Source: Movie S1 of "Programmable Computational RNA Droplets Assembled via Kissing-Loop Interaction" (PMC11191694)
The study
The authors build droplets (condensates) in a test tube from short synthetic RNA strands, with no cells involved. The strands hybridise into branched motifs that stick to one another through kissing loops, a base-pairing contact between RNA hairpin loops. The sensing motif (KL_Mut2-Xs) has four kissing-loop ends and two extensions, each with a toehold matching one microRNA. The authors test how droplets respond to different microRNA inputs.

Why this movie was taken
It is one of a set comparing inputs, and here both matching microRNAs, m1 (miR-1307-3p) and m2 (miR-1204), are added; other movies show m1 alone, m2 alone, buffer, or two unrelated microRNAs. RNA is stained with SYBR Gold (green; brighter where stained RNA is more concentrated). Single-panel confocal time-lapse at 30 °C. The printed clock (h:m:s) runs from 00:00:00 to 00:20:00, with only about five distinct images, so frames repeat. Scale bar 50 µm.

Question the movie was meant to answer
What happens, if anything, to the shape, number and brightness of the droplets over time when both microRNAs are present?

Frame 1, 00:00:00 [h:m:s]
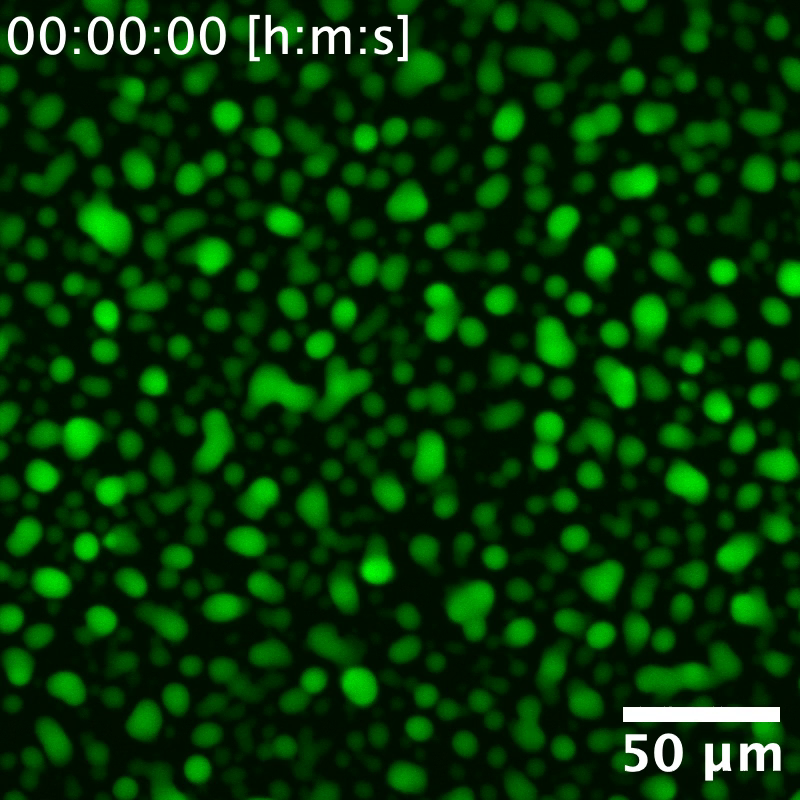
Short synthetic RNA strands have condensed into a dense, RNA-rich phase. Within each droplet, strands hybridise into branched motifs, and each motif's four kissing-loop ends pair with the loops of its neighbours. Four ends per motif let the network extend in all directions, while each contact is probably weak enough to break and re-form, so the material can flow. The sensing motif also carries two toeholds, one for miR-1307-3p and one for miR-1204. A matching microRNA should bind its toehold and probably invade the adjoining duplex by strand displacement. The experiment asks whether supplying both inputs dismantles the motif, lowering its valency until the network fails, or leaves the droplets intact.

At clock zero the network is holding. SYBR Gold reports RNA concentrated in hundreds of separate droplets, mostly a few to about 15 µm across, with little signal in the solution between them. Many are rounded, as surface tension would produce, but others are oval, paired or lobed, suggesting contact or coalescence that has not relaxed and hence a rather viscous material. Fainter droplets may simply lie partly outside the focal plane, so their dimness need not mean less RNA. One frame cannot show whether the microRNAs have begun to act.

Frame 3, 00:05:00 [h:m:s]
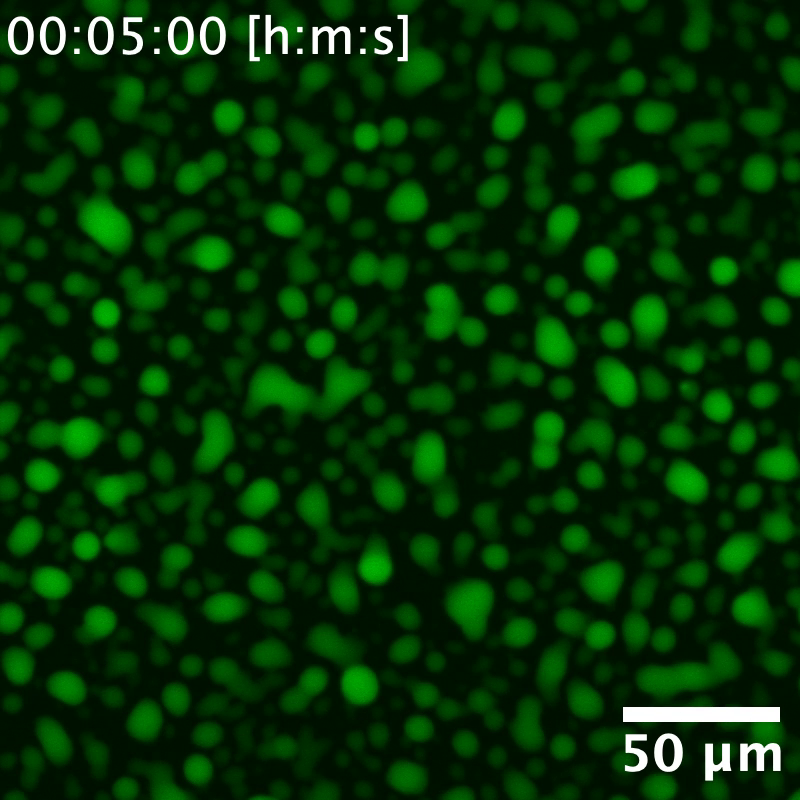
The RNA network is still holding, and nothing yet marks a response to the microRNAs. After five minutes nearly every droplet is in place and smooth. SYBR Gold signal above the solution has dropped by about a quarter, large outlines are about a tenth broader and the solution between them is faintly brighter. That could be read as the network loosening, but the buffer and unrelated-microRNA movies show the same dimming and broadening over the same five minutes. More likely the addition itself is responsible, through dilution or dye redistribution, perhaps with bleaching or slight defocus. Strand displacement may have begun, but the stain cannot show it.

The material does flow. Touching neighbours have fused or widened the neck between them, and notched droplets have filled out into smooth ovals as surface tension rounds them. Many lobed shapes remain unrelaxed, supporting the earlier reading of a viscous liquid. Fusion proceeds in the buffer control too, so it is a property of the intact liquid, and the modest loss of separate droplets comes mainly from merging rather than dissolution.

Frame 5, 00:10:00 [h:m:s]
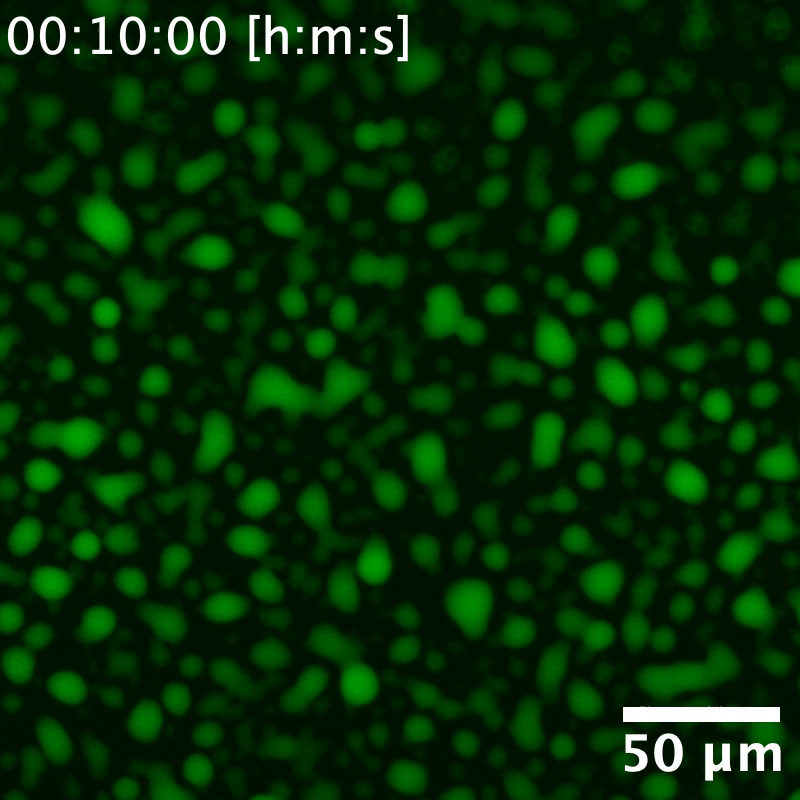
The RNA network has begun to fail locally. Several small, faint droplets, mostly along the upper edge and upper right of the field, now contain dark, RNA-poor pockets, and some have almost faded into the solution. Bleaching would not carve holes, and droplets given buffer or unrelated microRNAs stay solid, so this is the first sign that the matching inputs are acting. Probably toeholds are being invaded, leaving some motifs with too few kissing loops to hold the network; water and freed strands then collect inside faster than they can escape. The loss is graded: SYBR Gold signal has fallen by about a quarter near the upper edge but only about a tenth toward the lower edge, whereas it fell evenly across the field with unrelated inputs. Inputs arriving from one side would explain this, and small droplets may fail first because inputs reach their whole volume sooner.

Most larger droplets remain smooth, only modestly dimmer, and still liquid: touching pairs have merged into capsules, and necks have widened. Part of that dimming also occurs without matching microRNAs. Droplet number is falling through fusion and now, in places, dissolution.

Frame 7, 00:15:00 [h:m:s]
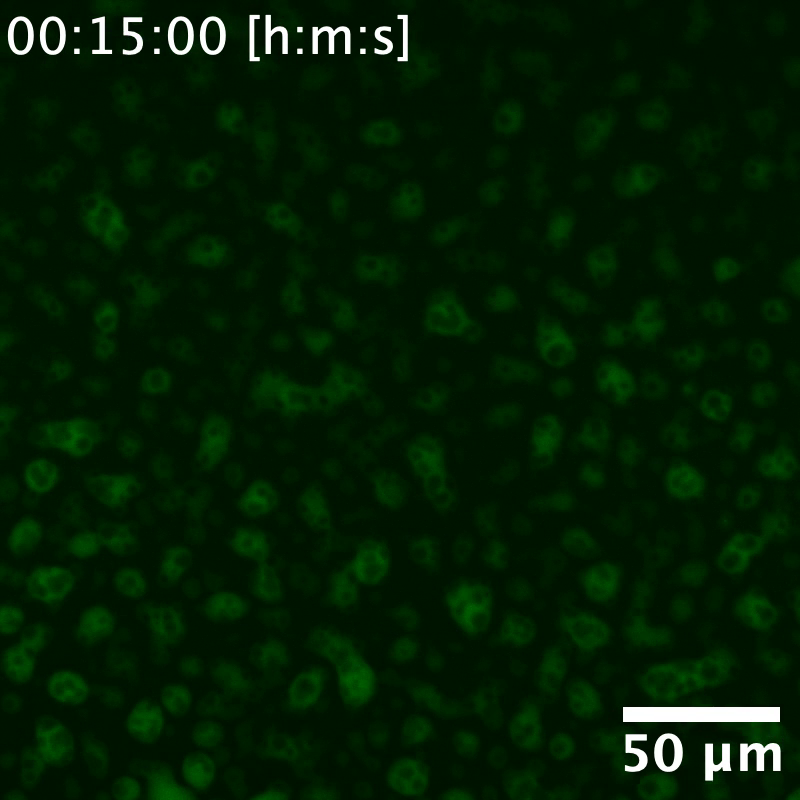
The RNA network is now failing across the whole field, and from within. Nearly all the larger droplets, smooth five minutes ago, are riddled with round, RNA-poor vacuoles, leaving rings or foam, and SYBR Gold signal has fallen by about 70 per cent. Outlines have shrunk only about an eighth in area, which argues against erosion from the surface alone: the microRNAs probably penetrated the droplets and split motifs throughout. In DNA nanostar droplets cut by an enzyme inside them, trapped fragments inflate similar vacuoles by osmotic pressure (PMC10275875), and displaced RNA strands may do the same here.

Droplets toward the lower edge keep the most signal, extending the earlier gradient. With miR-1204 apparently added alone, hollowing also sweeps across the field from one edge, later and over about ten minutes. The delay before collapse may therefore be mostly the time inputs take to arrive, although a threshold in average valency could sharpen it. Large droplets fail too, so size affects timing at most. The surrounding solution is not visibly brighter, probably because released RNA is diluted into a much larger volume. One dumbbell is now a single small oval, through rounding or loss of a lobe, while many lobed and elongated droplets keep their shape.

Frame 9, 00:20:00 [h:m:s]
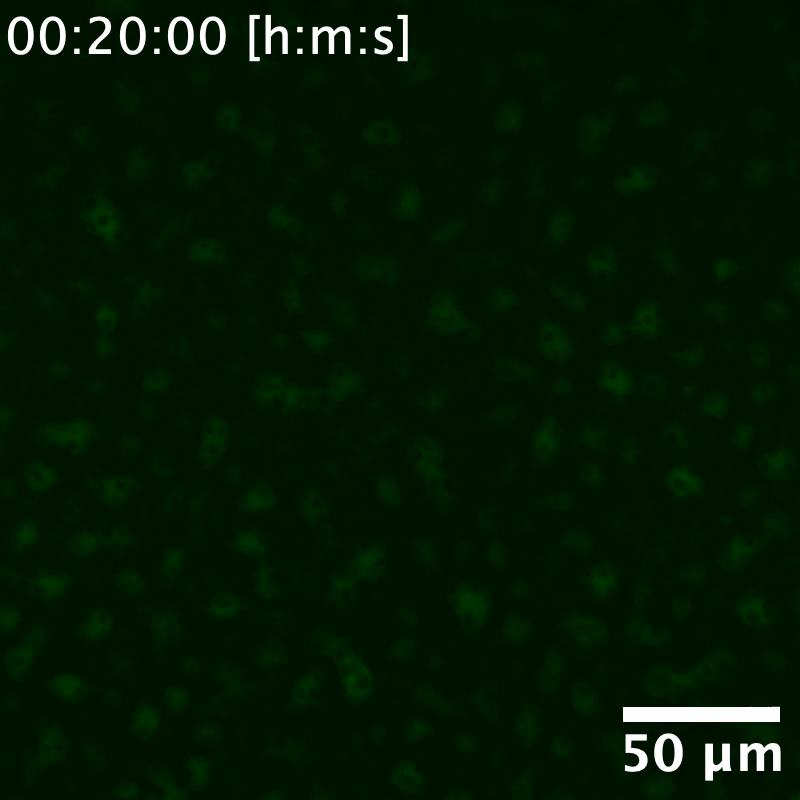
The RNA network has now lost most of its cohesion, and what remains is dissolving in place. Ring-like and foamy droplets have become faint, ragged patches at the same positions, so the RNA has not simply drifted away; SYBR Gold signal above the solution is down to roughly a tenth of its starting value. Many vacuole rims have thinned or broken open, and outlines are now frayed and often smaller. Probably the vacuoles have opened to the solution, letting cut motifs escape and exposing more of the remnant. The patches do not round up, so surface tension is now too weak, or the residue too stiff, to reshape them.

Droplets toward the lower edge have faded too, so their lead was a delay, not resistance. Bleaching may add to the dimming but cannot explain the broken shapes. At the same clock time, droplets given buffer, unrelated microRNAs or either matching microRNA alone are still smooth, dense and fusing. With both present they nearly disappear within 20 minutes, which fits a motif that must be invaded at both toeholds before the network falls apart this fast.

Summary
Short RNA strands hybridise into branched motifs whose kissing-loop ends pair with neighbours, making a network that condenses into RNA-rich droplets. Each sensing motif has a toehold for miR-1307-3p and another for miR-1204. Binding probably starts strand displacement; once both toeholds are invaded the motif should split, leaving pieces with too few loops to hold the network together.

At 00:00:00 hundreds of droplets are dense and separate. By 00:05:00 SYBR Gold signal has dropped by about a quarter while touching droplets fuse and slowly round, but buffer and unrelated inputs give the same result, so this stage is not a microRNA response. By 00:10:00 fusion has continued, and small, faint droplets toward the upper edge contain RNA-poor pockets or have nearly vanished. By 00:15:00 the failure is field-wide: most larger droplets are riddled with vacuoles and signal has fallen by about 70 per cent in five minutes, least toward the lower edge. By 00:20:00 only faint, ragged remnants remain at the old positions, with roughly a tenth of the starting signal. The file continues to 01:00:00, and the remnants keep fading in place to barely detectable traces without re-forming droplets.

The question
With both microRNAs present, droplets change from smooth, rounding bodies (00:00:00 to 00:10:00) to vacuolated rings and foam (00:15:00), then broken remnants (00:20:00) and traces (01:00:00). Their number falls, first mainly by fusion, later by dissolution; faint residues make a final count uncertain. Brightness falls modestly at first, steeply between 00:10:00 and 00:15:00, and nearly to background by 00:20:00.

The companion movies supply most of the cause. With buffer or unrelated microRNAs, droplets dim early, keep fusing and stay dense for the full hour, so collapse needs matching inputs and is not bleaching. With one matching input (the movies taken as miR-1307-3p alone and miR-1204 alone, from their listed order), droplets stay dense through 20 minutes. The first then stays solid to one hour. The second hollows from about 25 minutes and dims strongly, but a continuous dense phase with holes remains at one hour. Vacuoles alone therefore do not prove that both inputs have acted; rapid loss of the dense phase is what sets the two-input case apart. No movie reports strand displacement directly.

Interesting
First, vacuoles form inside droplets before outlines shrink much. Inputs may penetrate and cut motifs throughout, with fragments trapped inside drawing in water, as in enzyme-cut DNA nanostar droplets (PMC10275875). I am confident of the vacuoles, moderately of this cause. That one single input also makes them suggests that displaced strands, or a rearranged network, can open vacuoles without full loss of valency. Labelled microRNA and a labelled motif strand, imaged in z-stacks every few seconds, would test it.

Second, collapse follows a delay and reaches the upper edge first. Because hollowing also sweeps across the field in a single-input movie, inputs arriving from one side probably explain much of the delay; a valency threshold could add to it, but five-minute sampling cannot separate them. Premixing or reversing the side of addition would test delivery; titrating inputs, or mixing in motifs of lower valency, would test the threshold.

Third, droplets fuse and round early, yet late remnants stay ragged. Surface tension may have become negligible, or a stiffer residue of uncut or partly cut motifs may persist. I am unsure which, although the residue does go on fading to one hour. FRAP on remnants and gel analysis of their RNA would separate these.

